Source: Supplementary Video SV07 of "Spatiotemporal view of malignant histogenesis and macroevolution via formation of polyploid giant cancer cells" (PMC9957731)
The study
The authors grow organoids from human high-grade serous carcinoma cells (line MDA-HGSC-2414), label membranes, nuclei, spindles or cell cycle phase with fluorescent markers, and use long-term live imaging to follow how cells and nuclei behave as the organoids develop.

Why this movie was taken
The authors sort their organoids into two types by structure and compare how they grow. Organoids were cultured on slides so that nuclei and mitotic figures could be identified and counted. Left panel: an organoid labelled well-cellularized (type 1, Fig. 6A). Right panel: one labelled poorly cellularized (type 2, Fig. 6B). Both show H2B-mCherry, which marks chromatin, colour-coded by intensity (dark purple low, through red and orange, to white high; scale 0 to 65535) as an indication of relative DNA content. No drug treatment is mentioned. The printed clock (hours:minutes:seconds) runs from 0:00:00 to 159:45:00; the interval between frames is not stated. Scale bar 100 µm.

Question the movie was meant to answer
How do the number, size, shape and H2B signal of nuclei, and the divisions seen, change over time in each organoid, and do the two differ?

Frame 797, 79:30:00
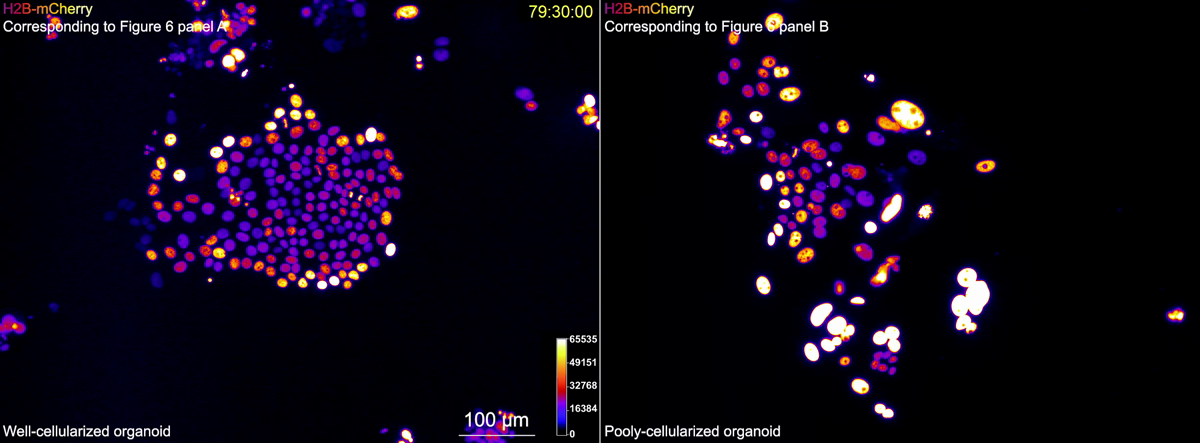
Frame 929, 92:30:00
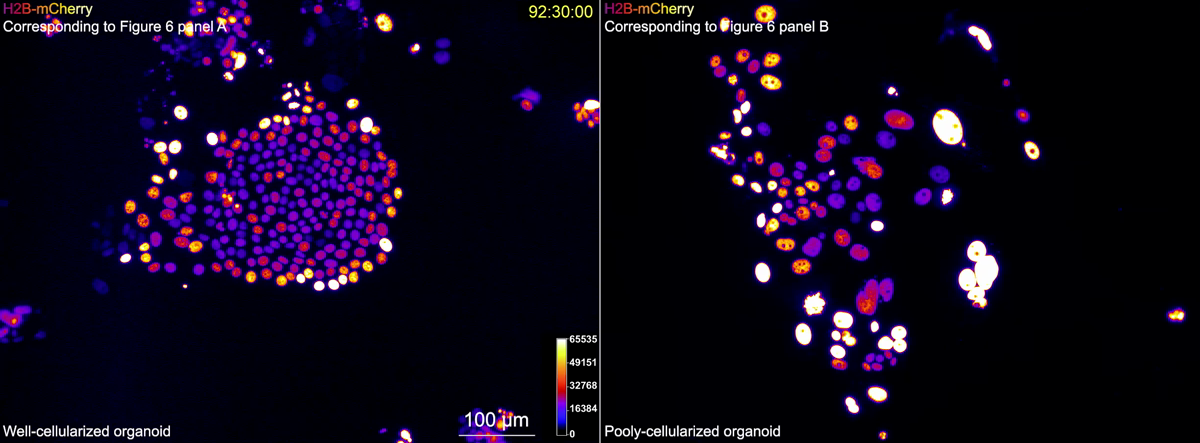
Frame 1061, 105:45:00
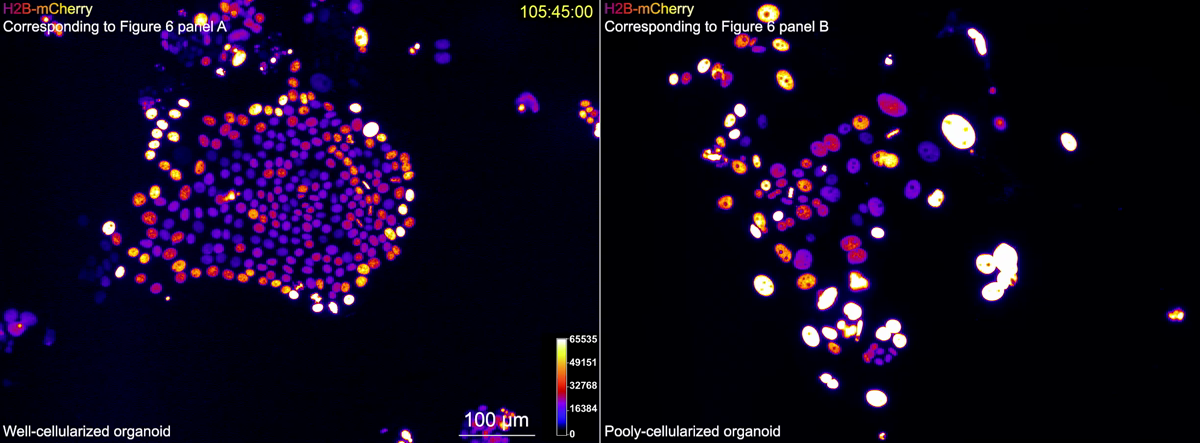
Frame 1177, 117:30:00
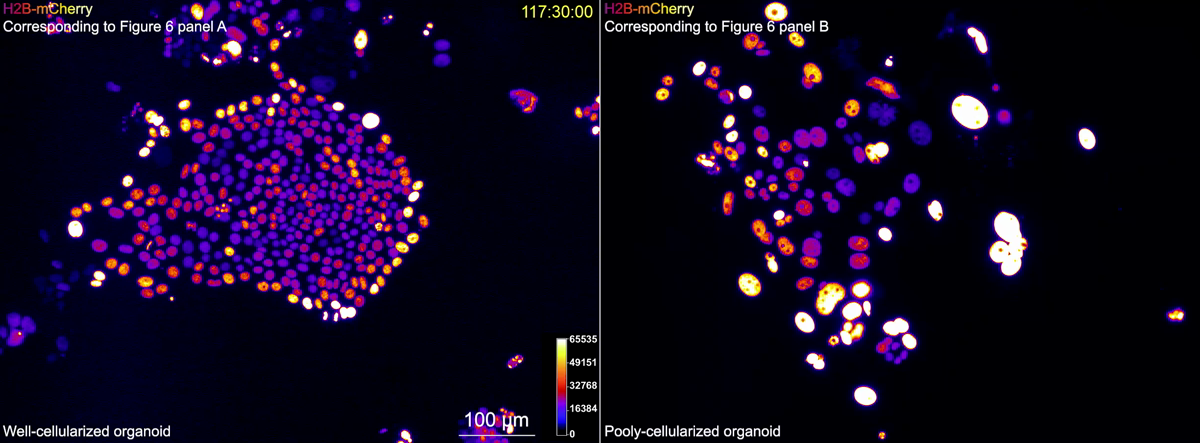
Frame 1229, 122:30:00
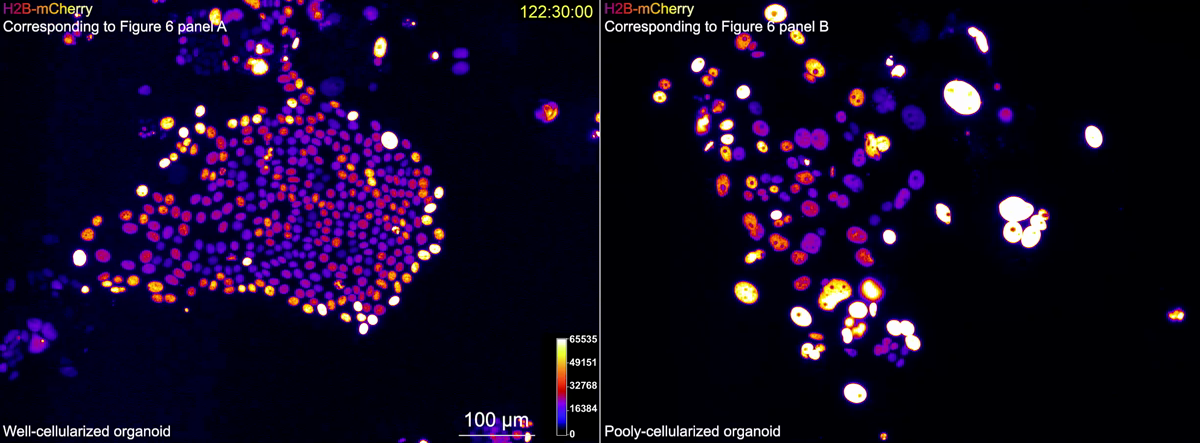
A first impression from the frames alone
Failed mitosis pools several nuclei into one chromosome mass and can lower nuclear number. Frames: in three separate cases touching nuclei condense together into one mass. The pair at 63 h comes out as one lobed nucleus by 79.5 h. The large nucleus and its neighbour become one compact mass that yields no sisters. The trio becomes one mass by 144.5 h. Knowledge: nuclei in common cytoplasm can enter mitosis together and share a spindle. Inference: arrest plus exit could turn multinucleated cells into mononucleated cells with one large genome, so a lone giant nucleus may descend from a multinucleated cell rather than from endoreplication. Only the 63 h case completes the sequence to one nucleus.

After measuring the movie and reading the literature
Several nuclei merge through one failed cell division
In one ovarian cancer organoid, three of four groups of touching nuclei that condensed together came out as one nucleus-like body instead of dividing, but only one of the three was a clean single nucleus that stayed intact as long as it was followed; the fourth group divided into three.

Giant cancer cells may hold several nuclei or one enormous one. Could a failed division convert the first state into the second? The decisive tests cannot be run here: this movie has no membrane label, and I made no census. What follows rests on four selected events in one organoid. Three ended as one nuclear body; one ended as three nuclei.

At the upper edge two touching nuclei condense together at about 63 h, form one spiky mass, stay arrested about 16 h, and reappear as one bilobed nucleus that becomes an oval. Its signal is 1.06-1.09 of the summed inputs, but a reference nucleus rose 1.41-fold; if that is drift the product holds about three quarters of the sum, still about 1.3 times the brighter partner. This is the only clean case.

At the lower end three nuclei condense at about 144 h, become one mass, and re-expand from about 149 h as one hyperlobed body until the film ends. Saturation hides whether all lobes are joined.

The third case goes from one nucleus to two by a tripolar mitosis at about 78 h, pools at 101.75 h, stays compact for over 20 h, relaxes into one smooth nucleus, then breaks into debris near 130 h. Its product has 1.03-1.11 of the inputs' earlier signal, but the cell probably dies.

Against a general rule: another cluster pools and divides into three; a touching cluster never merges; a membrane-labelled cell in SV03 pools three nuclei and goes on to make more; and several-to-one by mitosis was seen in neither of two other movies viewed.

Seen, then: shared condensation, no separated sisters, one body. Inferred: shared cytoplasm, failed anaphase, one re-formed envelope. Restitution of a multinucleated cell's mitosis explains these best. Fig. 6B, the paper's own figure of this organoid, shows the trio at 144:45 with one connected multipolar tubulin structure, and the tripolar division that made the third case's pair. The authors call the trio's figure disorganised MEM and, in what I read, do not say that three nuclei entered and one body left.

The ingredients are published in the source paper: synchronised pooling, restitution mitosis, and giant nuclei from several by fusion. Slippage giving one nucleus, and failed mitosis in multinucleated cells, are also in print. What remains new is only the explicit several-in, one-out sequence in three cells. That lone giant nuclei usually arise this way is untested and not claimed.

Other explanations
(1) Separate cells overlapping in projection: against, all partners visibly condense and none reappears; case 1 signal exceeds one partner even after the worst-case correction (~1.3x). Not excluded without membranes; ~10%.
(2) Entosis just before mitosis: a possible source of shared cytoplasm, not excluded, compatible with the main explanation; not needed for case 2, whose inputs are sisters.
(3) Interphase nuclear fusion, as in the paper's Fig. 5A/SV05: against here, merging occurs in condensed chromatin; ~5%.
(4) Mitotic catastrophe: fits case 2's end, and its blurred compact phase may already be dying chromatin; case 3 fate unknown; case 1 regains a smooth interphase-like nucleus to frame 859.
(5) Multipolar division with daughters left touching: ~20% for case 3; and it is what the counterexample shows in separated form.
(6) Saturation or splice artefact: saturation blocks DNA sums in case 3 but does not turn three outlines into one spiky mass; jumps do not break tracks.

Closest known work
Nearest, opened: PMC9957731 (source). Same: synchronised pooling (Fig. 3A), failed multipolar mitosis (Fig. 3B, and from a nuclear cluster in Fig. 4B), giant nucleus from several by fusion (Fig. 5A). Left as new: only the explicit chain, counted in single cells, of several nuclei entering one failed mitosis and one body leaving.
PMC13672370 (passages read): mitotic slippage gives polyploid cells with a single, variably deformed nucleus; cytokinesis failure gives binucleated cells. Same exit; the passages read do not start from several nuclei. It cites Guidotti 2003 on binuclear hepatocytes (not opened).
PMC11711630 (passages read): large multinucleated cells after Aurora B inhibition delay over 3 times normal in mitosis, fail anaphase, continue endomitosis or die. Same arrest and fate, drug-driven; no nuclei-in versus nuclei-out count in the passages read.
Listing only, not opened: PMC9960874 (slippage in giant cells after doxorubicin), PMC5438690 (failed mitosis giving binucleated cells in spheroids), PMC7544505 (parental genomes merging after mitosis in C. elegans).

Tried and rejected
Signal sum for case 3: rejected, 54-82% saturated. Case 2 sum at frame 1018: rejected, segments merge with a bright neighbour; frame 940 used instead. Simple threshold for case 1 merged neighbours, replaced by watershed. Bean-shaped giant (886-1129) rejected as a fourth merger: one nucleus in, one out. Right-hand cluster rejected: nuclei stay separate. No census of shared mitoses and no check of the type 1 panel were made; no calls remained to add them at revision.

